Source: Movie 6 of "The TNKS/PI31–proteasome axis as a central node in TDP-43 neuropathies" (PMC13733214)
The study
The authors use cell lines, cultured mouse neurons and a mouse model of ALS (Prp-TDP-43 A315T, expressing mutant human TDP-43) to test how TDP-43 and the enzyme tankyrase (TNKS) relate to proteasome activity and to proteasome movement in axons. Some neurons are treated with the TNKS inhibitor XAV939, others with DMSO, its control.

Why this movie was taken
It is one of four movies of the transgenic, DMSO-treated group. Live primary motor neuron culture from E12.5 spinal cord, imaged at about day 6 in vitro; not every cell in such cultures is a motor neuron. Red is MV151, a cell-permeable fluorescent probe that binds the catalytic subunits of active 20S proteasomes. Spinning-disc confocal, single panel. The printed clock runs from 0:00 to 3:00, read as min:s; this fits 361 frames at the stated 0.5 s per frame. Scale bar 15 µm.

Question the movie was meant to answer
Do labelled 20S proteasomes move along the axon of this neuron, and if so in which direction, how fast and how far?

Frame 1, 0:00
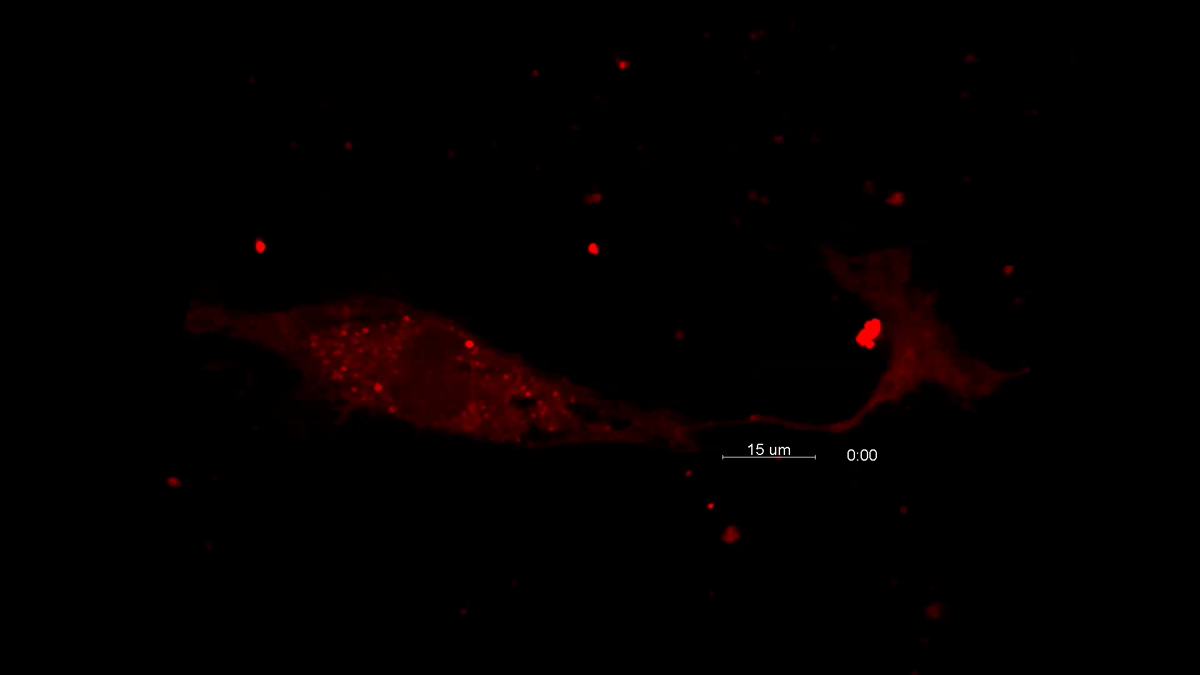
A neuron's proteasomes degrade ubiquitin-tagged proteins: the 20S core holds the proteolytic sites, and regulatory caps feed it substrate. Axons also need this capacity far from the cell body, and in other neurons proteasomes have been seen moving along axons in both directions, by diffusion and by motor-driven transport on microtubules, sometimes with vesicles. Kinesins generally carry cargo outward and dynein carries it back. Here the cell comes from mice expressing mutant TDP-43, without tankyrase inhibition, and the test is whether labelled particles travel along its axon.

At the start, the soma holds most of the MV151 signal. A diffuse cytoplasmic pool, probably dispersed proteasomes plus some unbound probe, surrounds many puncta crowded on both sides of a smooth, punctum-free oval that is probably the nucleus. Each punctum is too bright to be a single proteasome; it could be a cluster, proteasomes on a vesicle, or probe trapped in lysosomes. A thin process, the likely axon, runs about 30 µm to a flattened, faintly labelled expansion, either a large growth cone or a neighbouring cell. The process carries weak signal with only one faint spot partway along, so there is little obvious cargo yet. The bright cell-free specks are probably debris or probe aggregates. Motion cannot be judged from one frame.

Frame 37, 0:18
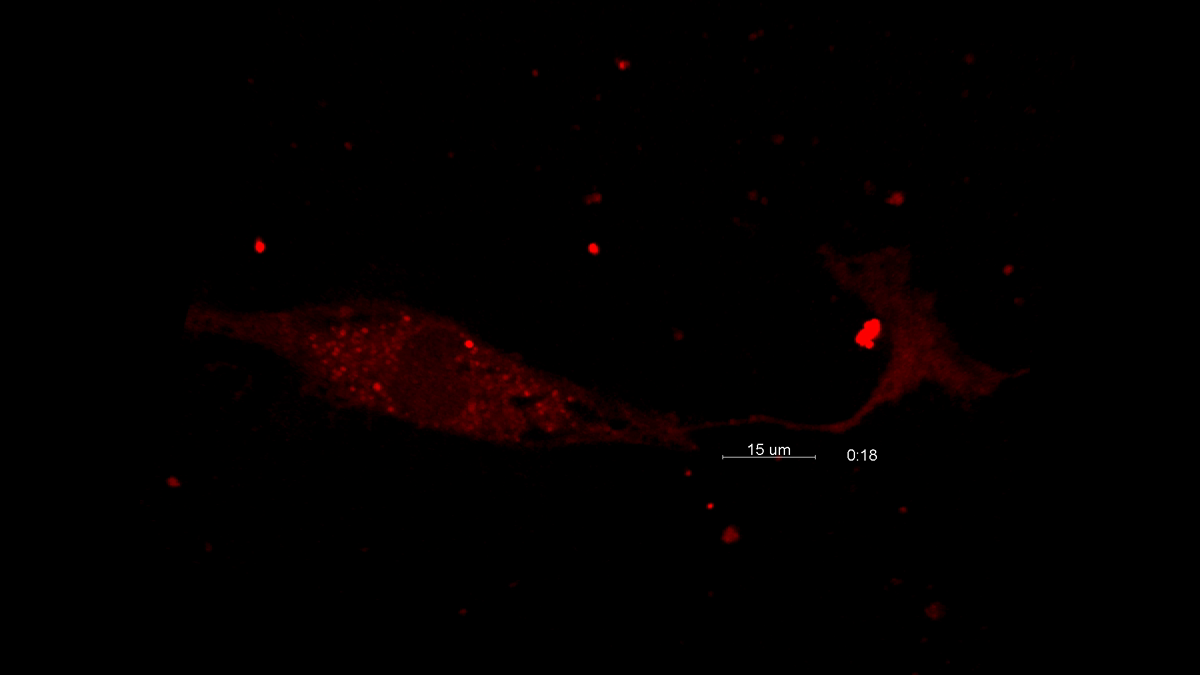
The axon is carrying an MV151-labelled body toward the soma. The spot seen partway along at the start proves to be two bodies: by about 0:08 one has separated and moves inward, covering about 3 µm by 0:18 at roughly 0.25 µm/s, while the other stays within a few tenths of a micron of its place. Dynein is probably pulling the first, because axonal microtubules are known to point their plus ends outward (PMC9033047) and inward travel is then dynein's direction. The pace is slower than fast axonal transport near 1 µm/s, as expected if the motors engage intermittently or work against drag. Random diffusion would not readily give such a one-way path, but this is still a single short run. The partner that stays behind is probably paused or tethered. Both could be proteasome clusters or proteasomes on or in vesicles; dispersed proteasomes would be invisible within the diffuse axonal signal.

In the soma, the two brightest puncta hold their positions beside the nucleus, as expected for large bodies anchored or hindered by crowded cytoplasm. The smaller puncta keep the same overall distribution, with only local shifts.

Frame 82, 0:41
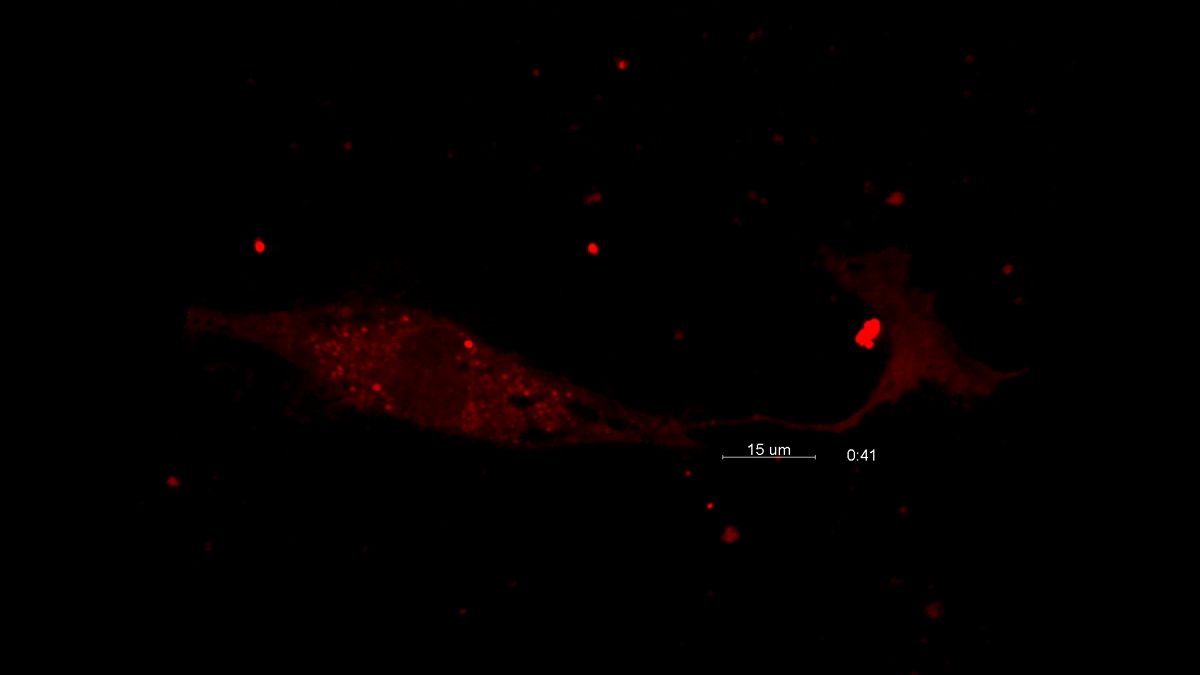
The axon's inward traffic continues. The body that left the mid-axon spot advances another 3 µm toward the soma by 0:41, moving in steps: a quick shift of about 1 µm near 0:21, then a slow creep below 0.1 µm/s. Such run-and-creep motion fits dynein that engages intermittently or works against drag. A second body becomes distinct at about 0:32 in the thicker distal part of the axon and also starts toward the soma. Its arrival makes a chance drift of one spot less likely and suggests that labelled material is being returned from the distal axon. The body left at mid-axon creeps outward by about half a micron, too slowly to tell a motor from local drift. Diffusing proteasomes could still exchange unseen.

In the soma, the two brightest puncta stay anchored beside the nucleus while smaller ones shift or change brightness locally, probably through confined motion or passage through the focal plane. The nucleus keeps a weak diffuse signal, whereas small cytoplasmic gaps toward the axon are nearly black. Those gaps are probably vacuoles or other compartments excluding the probe; the nuclear signal may be dispersed proteasomes, known in other nuclei, or unbound probe and out-of-focus light.

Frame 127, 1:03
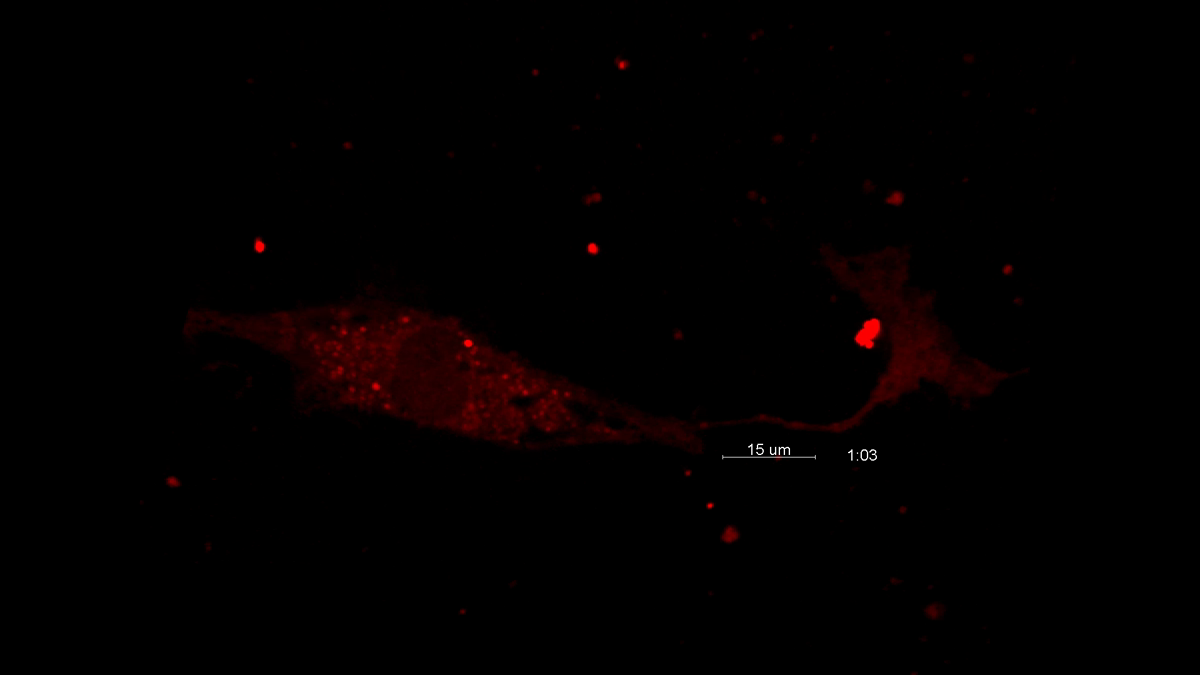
Three MV151-labelled bodies have now moved toward the soma along this axon. The first reaches the axon's base at about 0:48 and parks there, so the spot where the axon leaves the soma is arriving cargo, not something failing to set out. The second travels about 6.5 µm inward over this interval, at 0.3 µm/s on average. A third emerges from the thicker distal axon at about 0:57 and covers over 5 µm in about 6 s, reaching nearly 1 µm/s. That burst is in the range of fast axonal transport, so motor hauling, probably by dynein, explains it far better than drift or diffusion. The mid-axon body keeps creeping outward, now close to 2 µm beyond its starting place, so cargoes in the same narrow process differ in direction. This could reflect different motors on each, or a different balance between kinesin and dynein.

In the soma, the two brightest puncta remain anchored beside the nucleus and the smaller ones keep their clustered layout, with only local shifts. Strong transport in the axon beside such still bodies suggests that most somatic puncta are held in place or not loaded onto motors. The cell's edge at the axon base shifts slightly, suggesting minor remodelling.

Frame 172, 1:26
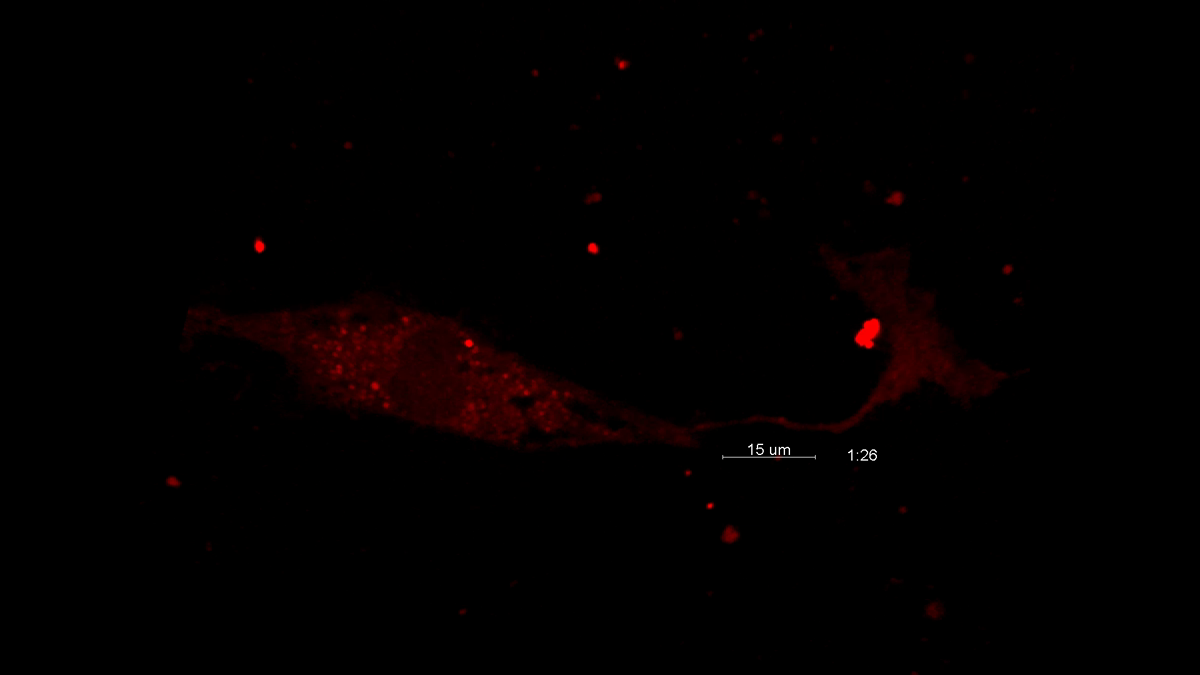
The axon carries labelled bodies in both directions past each other. The mid-axon body speeds up outward, covering about 3 µm at roughly 0.15 µm/s and coming to rest near 1:24. On the way, at about 1:10 to 1:16, it meets the second inward-moving body; the two signals merge, and by about 1:18 one body leaves toward the soma while another continues outward. The simplest reading is that they pass on separate microtubules, although a brief contact with an exchange of identity would look the same. The third inward body brakes after its fast run, lingers for about 10 s, then creeps closer to the same place. Such stops and slow stretches could come from opposing motors on one cargo, or from crowding where bodies meet in a thin axon. Farther out, a faint body leaves the neck of the distal expansion and moves inward, so the expansion exchanges cargo with this axon and at least its proximal part is probably continuous with it.

In the soma, the brightest punctum stays anchored beside the nucleus, while the second one dims in place, perhaps by leaving the focal plane. The cell margin at the axon base pulls in by about a micron, continuing the minor remodelling, while the distal expansion keeps its shape.

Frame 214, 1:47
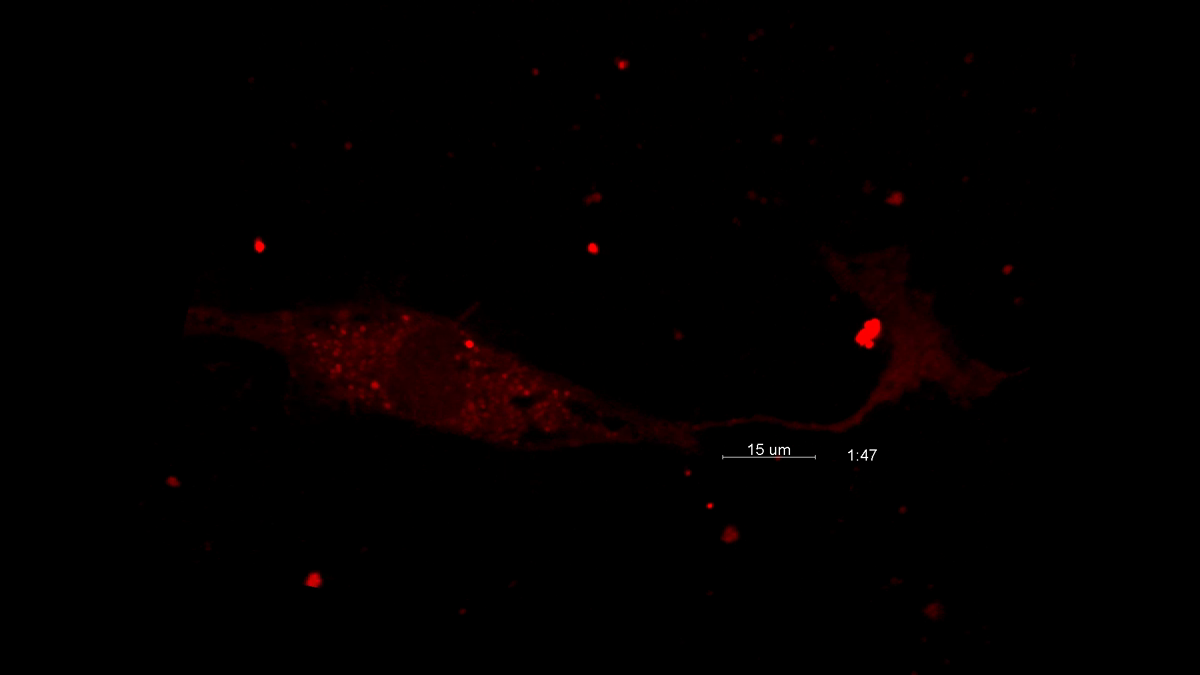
The axon's main traffic turns inward. A bright body leaves the farthest point the outward cargo had reached and runs back toward the soma, covering more than 7 µm by 1:46 at nearly 0.4 µm/s, with bursts to about 0.7 µm/s. Its brightness suggests that the outward cargo itself has reversed, as happens when dynein takes over from kinesin on one cargo. However, the slower third body had converged on the same place, so identities may have been swapped. A fainter body moves inward ahead of it and is caught up near 1:43. A weak one edges outward by about a micron until about 1:44 and turns back, and another emerges from the distal axon and moves inward. The body parked at the base is now creeping into the soma's tapered edge. Several cargoes moving at different speeds in both directions argue for independent motors rather than flow or stretching of the axon.

The soma's surface is more active: a thin spike 4 to 5 µm long appears beside the nucleus, faint at about 1:39 and clear by 1:43. It is probably a filopodium, and because it sharpens along its whole length, it may have swung into the optical section rather than grown from the surface. The two brightest puncta stay anchored beside the nucleus. The new bright body appears away from the cell margin and is probably drifting debris, not released proteasomes.

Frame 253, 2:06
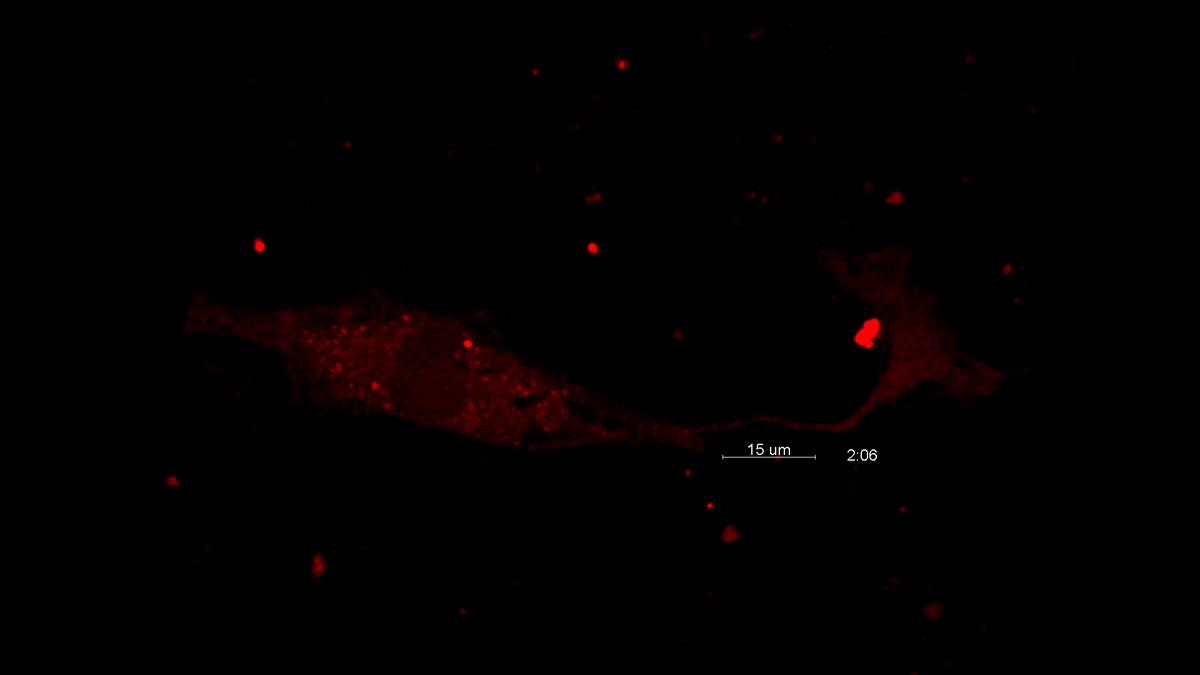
The axon continues to deliver labelled bodies to the soma. The one long parked at the base moves nearly 2 µm into the soma's taper, which completes a slow trip of about 10 µm from mid-axon and supports this process being an extension of this cell. The brighter follower comes within 2 to 3 µm of the soma. Mid-axon, another body travels about 4 µm inward. One distal body turns around: it moves inward until about 1:55, then outward by about 3 µm at 0.35 µm/s, and halts near 2:03. A reversal on that scale, at a steady pace, suggests a cargo carrying both kinesin and dynein, with the balance switching between them, rather than passive drift. Yet another body stays still a few microns from the soma, so docking and running coexist in the same stretch of axon.

At the soma's surface, the thin spike leans toward the cell margin by about 1:56 and dims, and its tip curls; a faint line is left at 2:06. The nearby puncta and fine fringes remain visible, so a whole-cell focal change looks unlikely. A filopodium probably swung and began to retract or leave the optical section, through actin turnover and rearward flow.

Inside the soma, the two brightest puncta remain anchored beside the nucleus, while smaller ones only jiggle or flicker within their clusters.

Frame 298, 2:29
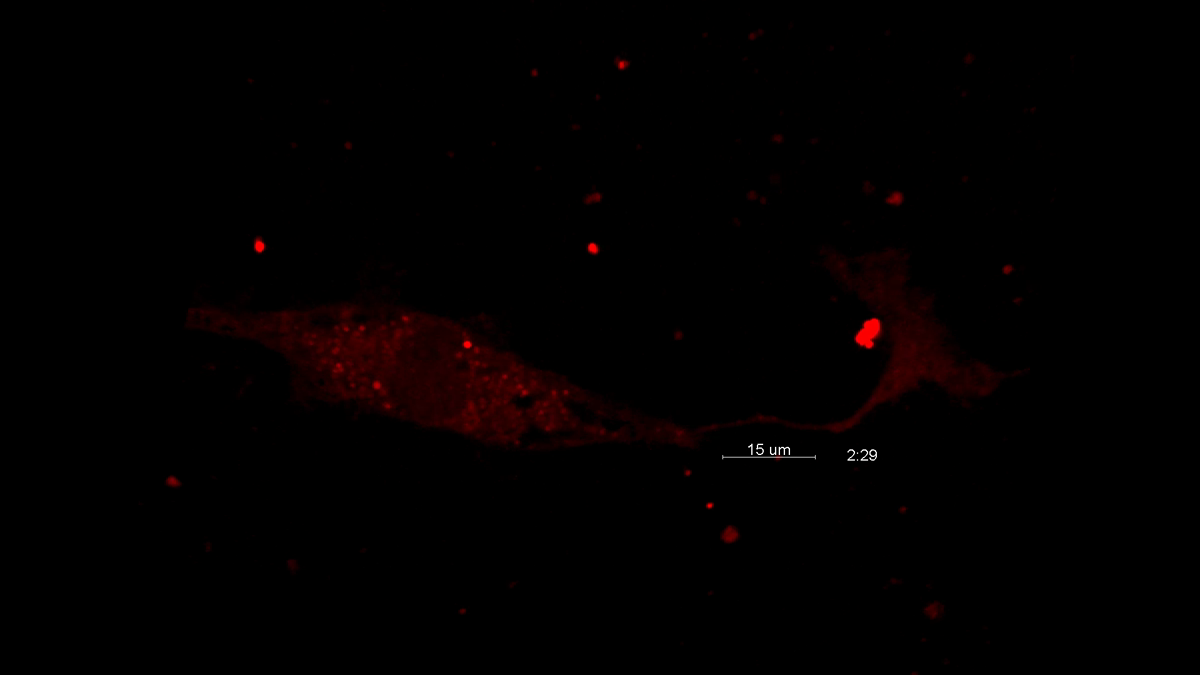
Labelled bodies run inward and several then stop at the axon's bend. The distal body that had just moved outward turns back by about 2:06 and travels 6 µm inward at about 0.35 µm/s, halting just beyond the crest of the bend at about 2:22; another body arrived just short of the crest near 2:13. The brightening at the bend is therefore newly arrived, paused cargo rather than a fixed thickening. Bends could slow transport by crowding or by a break in the microtubule tracks, but two pauses cannot establish that. Closer to the soma, a body that had come within about 2 µm of the axon's base moves back out by 2 to 3 µm until about 2:20, then turns in again. This short back-and-forth suggests that entry to the soma is not automatic and that kinesin and dynein may both be attached. The body already inside the soma's taper creeps on by another micron.

The spike beside the nucleus does not re-form; only a faint fringe remains there. The margin at the axon base draws in slightly, probably through actin turnover. The process on the opposite side of the soma continues out of view and shows no traceable cargo.

The two brightest puncta remain anchored beside the nucleus, and smaller ones only flicker within their clusters, so confinement dominates in the soma while the axon is active.

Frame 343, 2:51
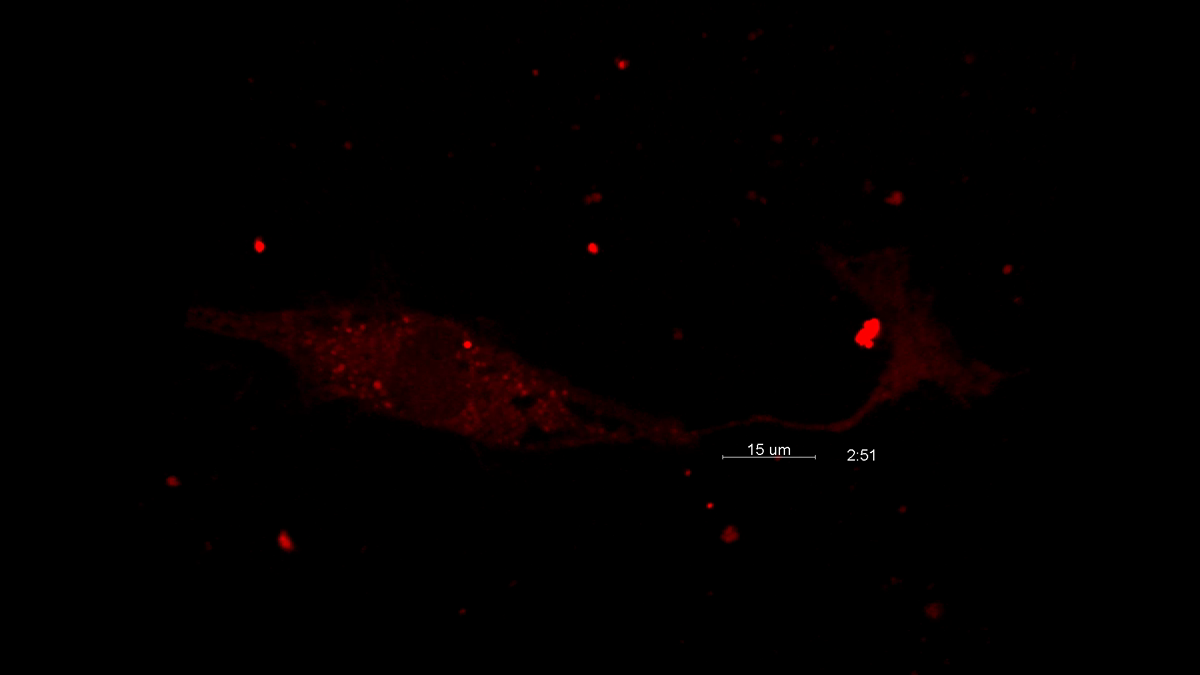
Another labelled body reaches the soma. The one that had wavered near the axon's base runs about 2.5 µm inward and stops at the soma's edge by about 2:40, the second clear arrival after the body that entered the taper earlier. That body now moves barely half a micron deeper, so cargo slows sharply on entering the soma, where the cytoplasm is wider and more crowded and the parallel axonal microtubules probably splay. In the axon, the two bodies at the bend stay paused, and one that had been still for almost a minute a few microns from the soma sets off inward after about 2:42, moving roughly a micron. Long pauses that end in inward movement suggest temporary docking or inactive motors, not permanent trapping. A faint body also creeps down the neck of the distal expansion toward the axon. No body leaves the soma and travels outward, so export of bright cargo is rare or absent here, although dispersed proteasomes could still diffuse out unseen.

In the soma, the two brightest puncta remain anchored beside the nucleus and the smaller ones hold their clusters. Faint, thin fringes persist along the margins, probably fine actin-based protrusions. The body brightening away from the cell is probably debris drifting into focus, not released proteasomes.

